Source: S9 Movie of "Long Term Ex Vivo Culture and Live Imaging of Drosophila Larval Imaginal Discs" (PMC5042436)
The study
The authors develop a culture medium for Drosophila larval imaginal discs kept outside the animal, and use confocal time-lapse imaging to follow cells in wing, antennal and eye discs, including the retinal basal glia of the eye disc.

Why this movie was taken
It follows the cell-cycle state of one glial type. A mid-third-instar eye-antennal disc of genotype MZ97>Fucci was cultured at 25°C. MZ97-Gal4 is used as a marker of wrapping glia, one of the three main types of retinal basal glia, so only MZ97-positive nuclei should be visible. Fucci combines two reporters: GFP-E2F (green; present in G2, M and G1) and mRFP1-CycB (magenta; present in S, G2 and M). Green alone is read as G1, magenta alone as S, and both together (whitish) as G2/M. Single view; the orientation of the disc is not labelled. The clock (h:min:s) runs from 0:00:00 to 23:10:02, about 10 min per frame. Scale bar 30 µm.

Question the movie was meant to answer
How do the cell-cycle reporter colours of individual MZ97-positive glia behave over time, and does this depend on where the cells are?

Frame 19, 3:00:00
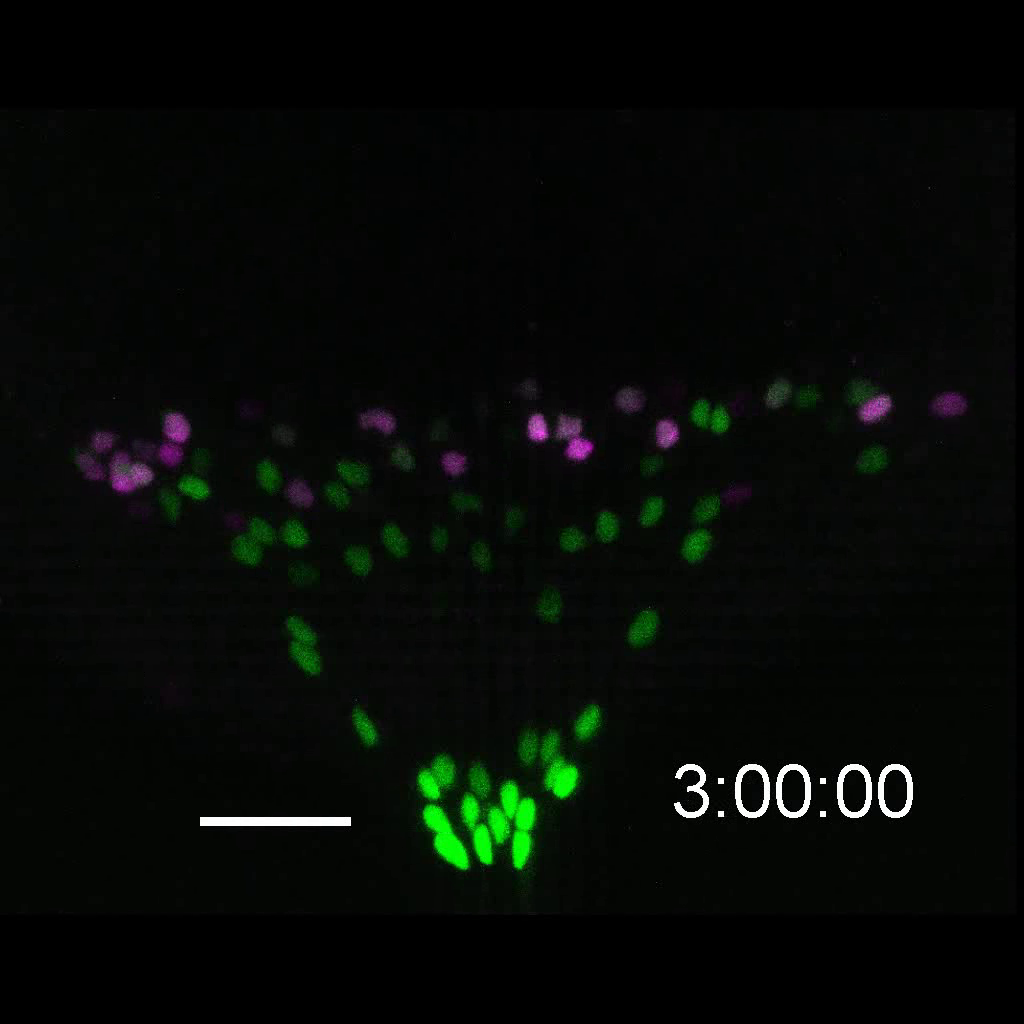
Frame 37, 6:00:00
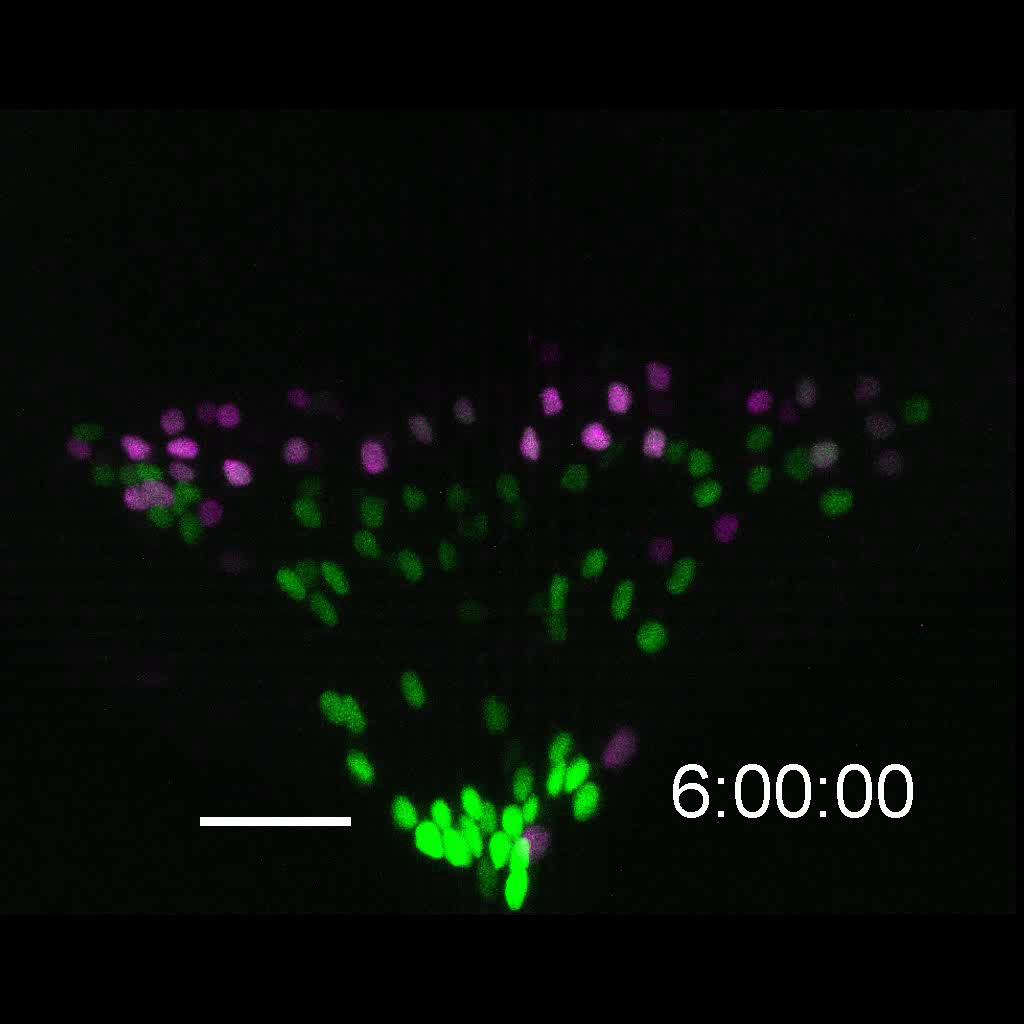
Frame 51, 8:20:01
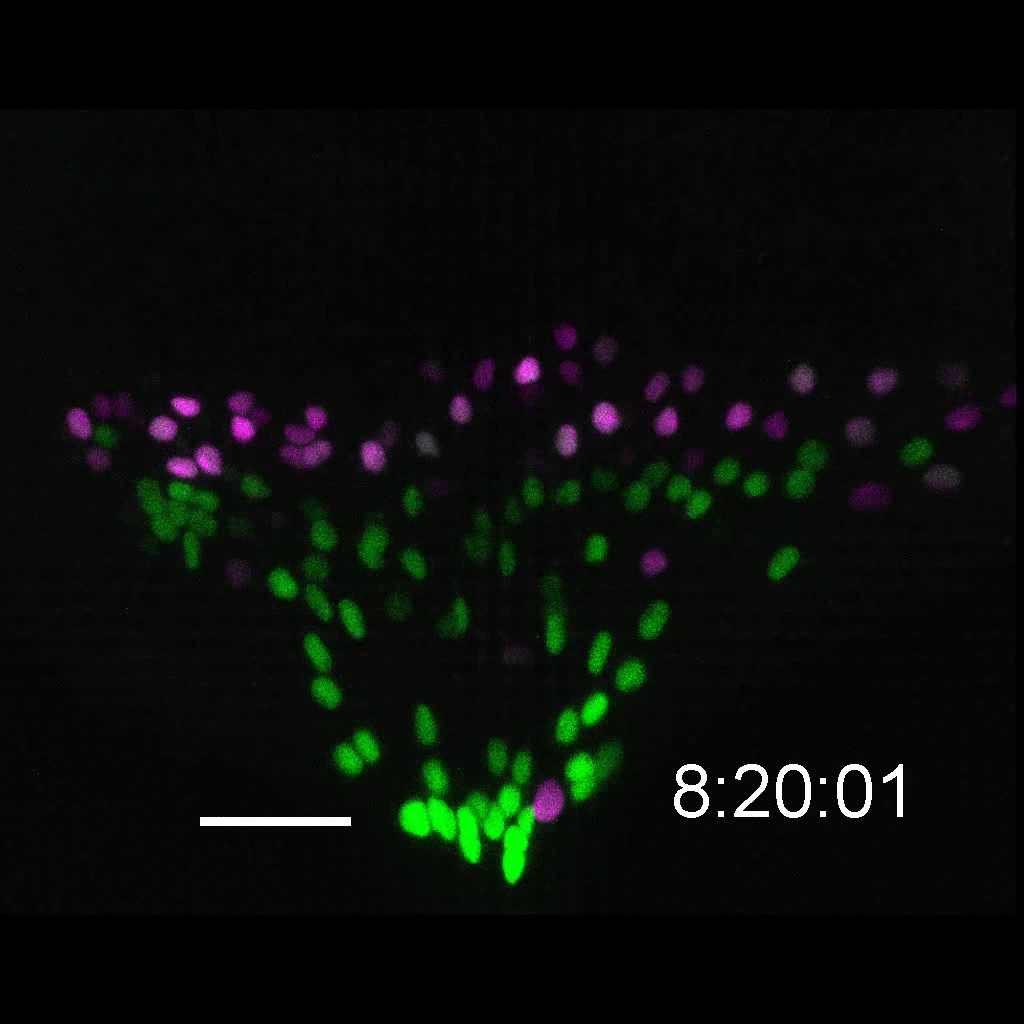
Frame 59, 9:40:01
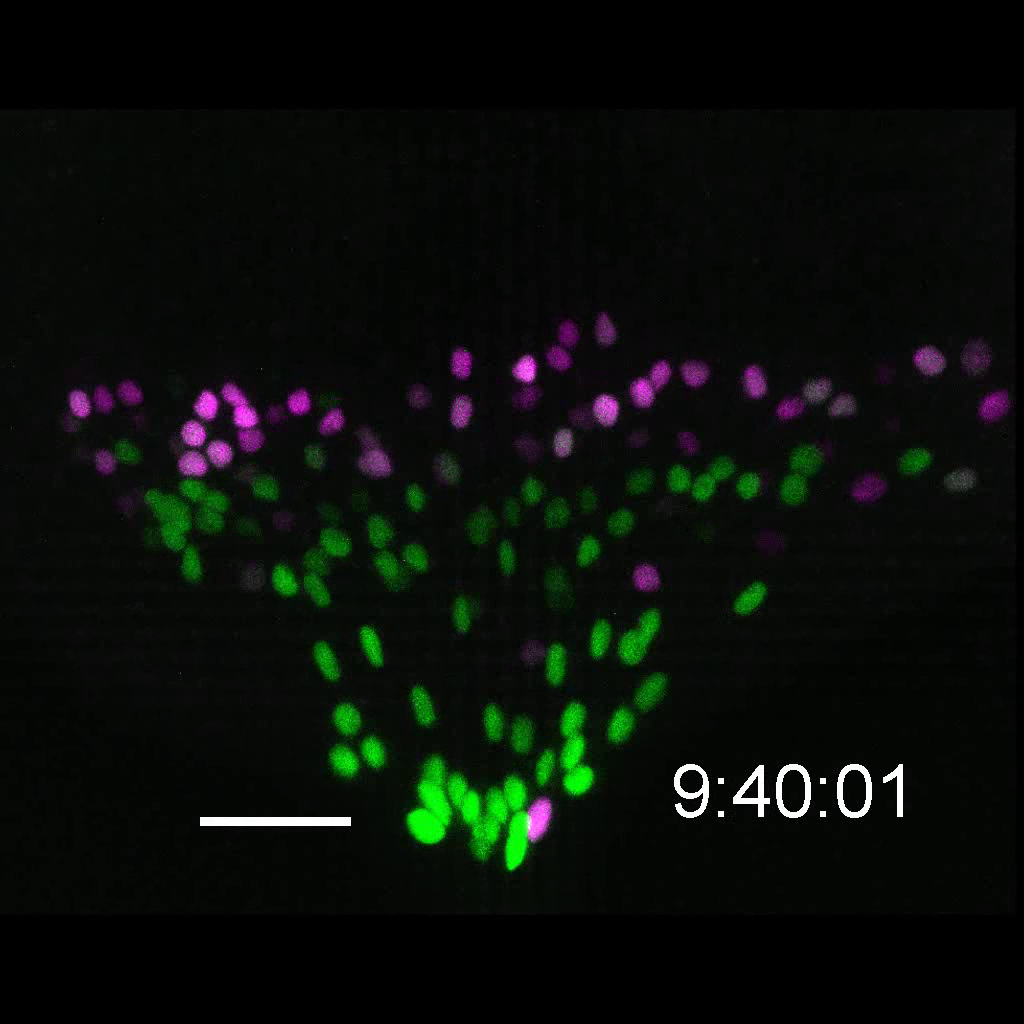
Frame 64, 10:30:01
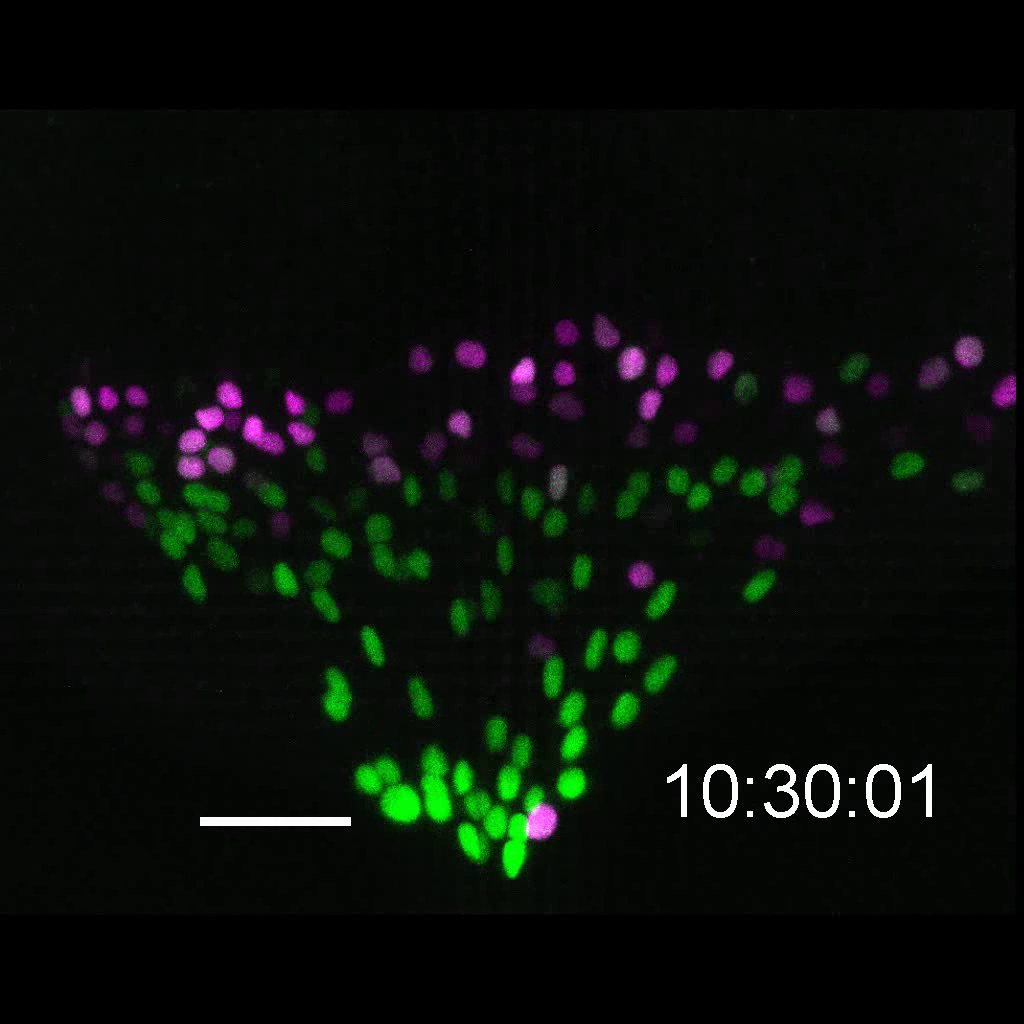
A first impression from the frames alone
Newly labelled front glia light up already CycB-positive, so MZ97 onset appears tied to S or G2. Frames: faint nuclei keep appearing at the front, mostly CycB-positive from the start, and brighten over 1-3 h. E2F-only first appearances are much rarer there. Both reporters need the same driver, so onset at a random phase should give many E2F-first cells. Inference: glia may switch on the wrapping programme during S or early G2, perhaps on reaching new axons. Alternatives: precursors spend nearly all their time in S/G2; nuclei rise from another depth; or the two fluorophores differ in maturation or detectability.

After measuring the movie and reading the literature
New wrapping glia first appear in S-phase colour
In one cultured fly eye disc, 21 of 24 glia that lit up with a wrapping-glia marker at the front showed the S/G2 cell-cycle reporter from first sight, 15 of them in the S-phase colour alone, but glial phase proportions published later already predict most of the shortage of G1-coloured starts.

Wrapping glia of the fly eye arise at the front of the glial field from surface glia. The first reader noticed that newly labelled MZ97+ nuclei there carry the CycB reporter from first sight, and proposed that marker onset is tied to S or G2. The direct test, knowing each precursor's phase before onset, cannot be run on any deposited movie.

The observation holds in this one disc. I tracked nuclei and inspected every faint, brightening newcomer with the preceding 2.5 h. Of 24 within about 9 um of the leading edge, 15 were CycB-only, 6 had both reporters and 3 were E2F-only. The rarity of E2F-only starts survives nine settings and several colour cut-offs. The same detector found 12 E2F-only starts behind the front, so they are visible. Front onset also occurs in S8, with a reporter that does not follow the cycle.

The interpretation only partly survives. It assumes that random onset would give many E2F-first cells. A later study counted basal glia as 32% G1, 26% S and 43% G2/M, with 34% MZ97+. Removing the mostly green MZ97+ cells leaves precursors near 21% G1, 29% S, 50% G2 (inference). CycB-positive starts should be 79%; 21 of 24 is no different (p=0.45). CycB-only starts do exceed expectation: 15 of 24 against 29% (p=0.001; 0.0003-0.009 over other plausible baselines).

Several results count against that excess. Already labelled front nuclei are 42% CycB-only, from which newcomers are not clearly different (p=0.06). At the six sites clean of any earlier signal the split is 3/2/1. Green nuclei are dimmer and brighten more slowly, which favours finding magenta ones. The baseline comes from fixed, older, whole discs. Culture slows division and raises cell death, and the CycB-only share is 9 of 17 before frame 70 but 6 of 7 after, so stalled S is possible. Reporter lag could also hide an onset in late G1.

Behind the front, several 'new' magenta nuclei look like G1 cells passing through a dark gap into S; they are not onset evidence.

The source paper reports front appearance and S-to-G1 progression of front cells, but not the phase at onset. The nearest paper opened, PMC7595039, has live onset and pan-glial Fucci separately. My searches found no combination. Decisive test: repo-driven Fucci with an independent MZ97 reporter, plus EdU.

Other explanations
1. Precursors are mostly in S/G2, so CycB-first is chance. FOR: derived baseline 79% CycB+ against 21/24 seen. AGAINST: predicts more double-positive than CycB-only starts (seen 6 v 15); Fig 5D shows dim green repo>Fucci nuclei at the front. About 60% sufficient for the shortage of E2F-first starts; could explain everything if apical front precursors are richer in S than whole discs.
2. MZ97+ G1 cells re-entering S (green, dark, magenta). FOR: seen at several interior sites (strips 31, 32, 34, 45); 1 of 15 front CycB-first sites had strong earlier green nearby (65), and eight had 16-29. AGAINST: 6 of 15 had 7 or less, and only 2 of 24 front starts had a green-dominant track ending nearby. About 15% for the front.
3. Nuclei rising from another depth. AGAINST: stacks of 30-60 slices (that the movie is a projection is inferred); slow brightening; S8. About 10%.
4. Maturation or detectability. AGAINST: mRFP1 matures more slowly than GFP (established knowledge), favouring green first; 12 interior green starts were caught. FOR: CycB-only nuclei are brighter (median 81 v 57), and green starts brighten less in 1.2 h (1.6-1.8 v 2.1-2.5 fold), so some could fail the filter. About 20% as a partial contributor.
5. CycB-only is not ordinary S (low GFP-E2F or stalled S in culture). FOR: some stay so 6-8 h; glial divisions almost stop after 10 h and cell death rises in culture; the CycB-only share is 9/17 before frame 70 and 6/7 after. About 30%.

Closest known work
Nearest: PMC7595039 (opened). Same: live conversion of repo+ glia to MZ97+ (88 events in three discs), and repo>Fucci phase percentages. Differs: the two are never combined, and wrapping glia are called post-mitotic. Left as new: only the phase at first MZ97 detection (15/6/3 of 24).
PMC5042436 (source, opened): front appearance, and front cells in S then G1; no onset phase.
PMC5818001 (abstract only): endocycle and endomitosis in subperineurial glia; different glia, no onset timing in the abstract.
PMC6508744 (abstract only): switch from mitosis to endocycle with terminal differentiation in the prothoracic gland; the known general kind.
PMC12867482 (abstract only): peripheral wrapping glia grow without division.

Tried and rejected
Drift or spliced frames: no large ones. Green starts undetectable: rejected by 12 interior green starts, though lower green brightness leaves some bias. Interior fade-ins as onsets: not counted; S9 shows green-dark-magenta there, and the 26 interior fade-ins in S8 (more than its 19 front ones) were mixed with crowding and tracking breaks, so the tracker also makes false newcomers in crowded areas. Front-interior contrast as proof: dropped, p depends on settings. 'E2F-first is rarer than chance': dropped, p=0.45 against the derived baseline (p=0.048 against the raw whole-glia 31.8%; p=0.11-1 over other baselines). First tracker run failed on invalid values and was rewritten.

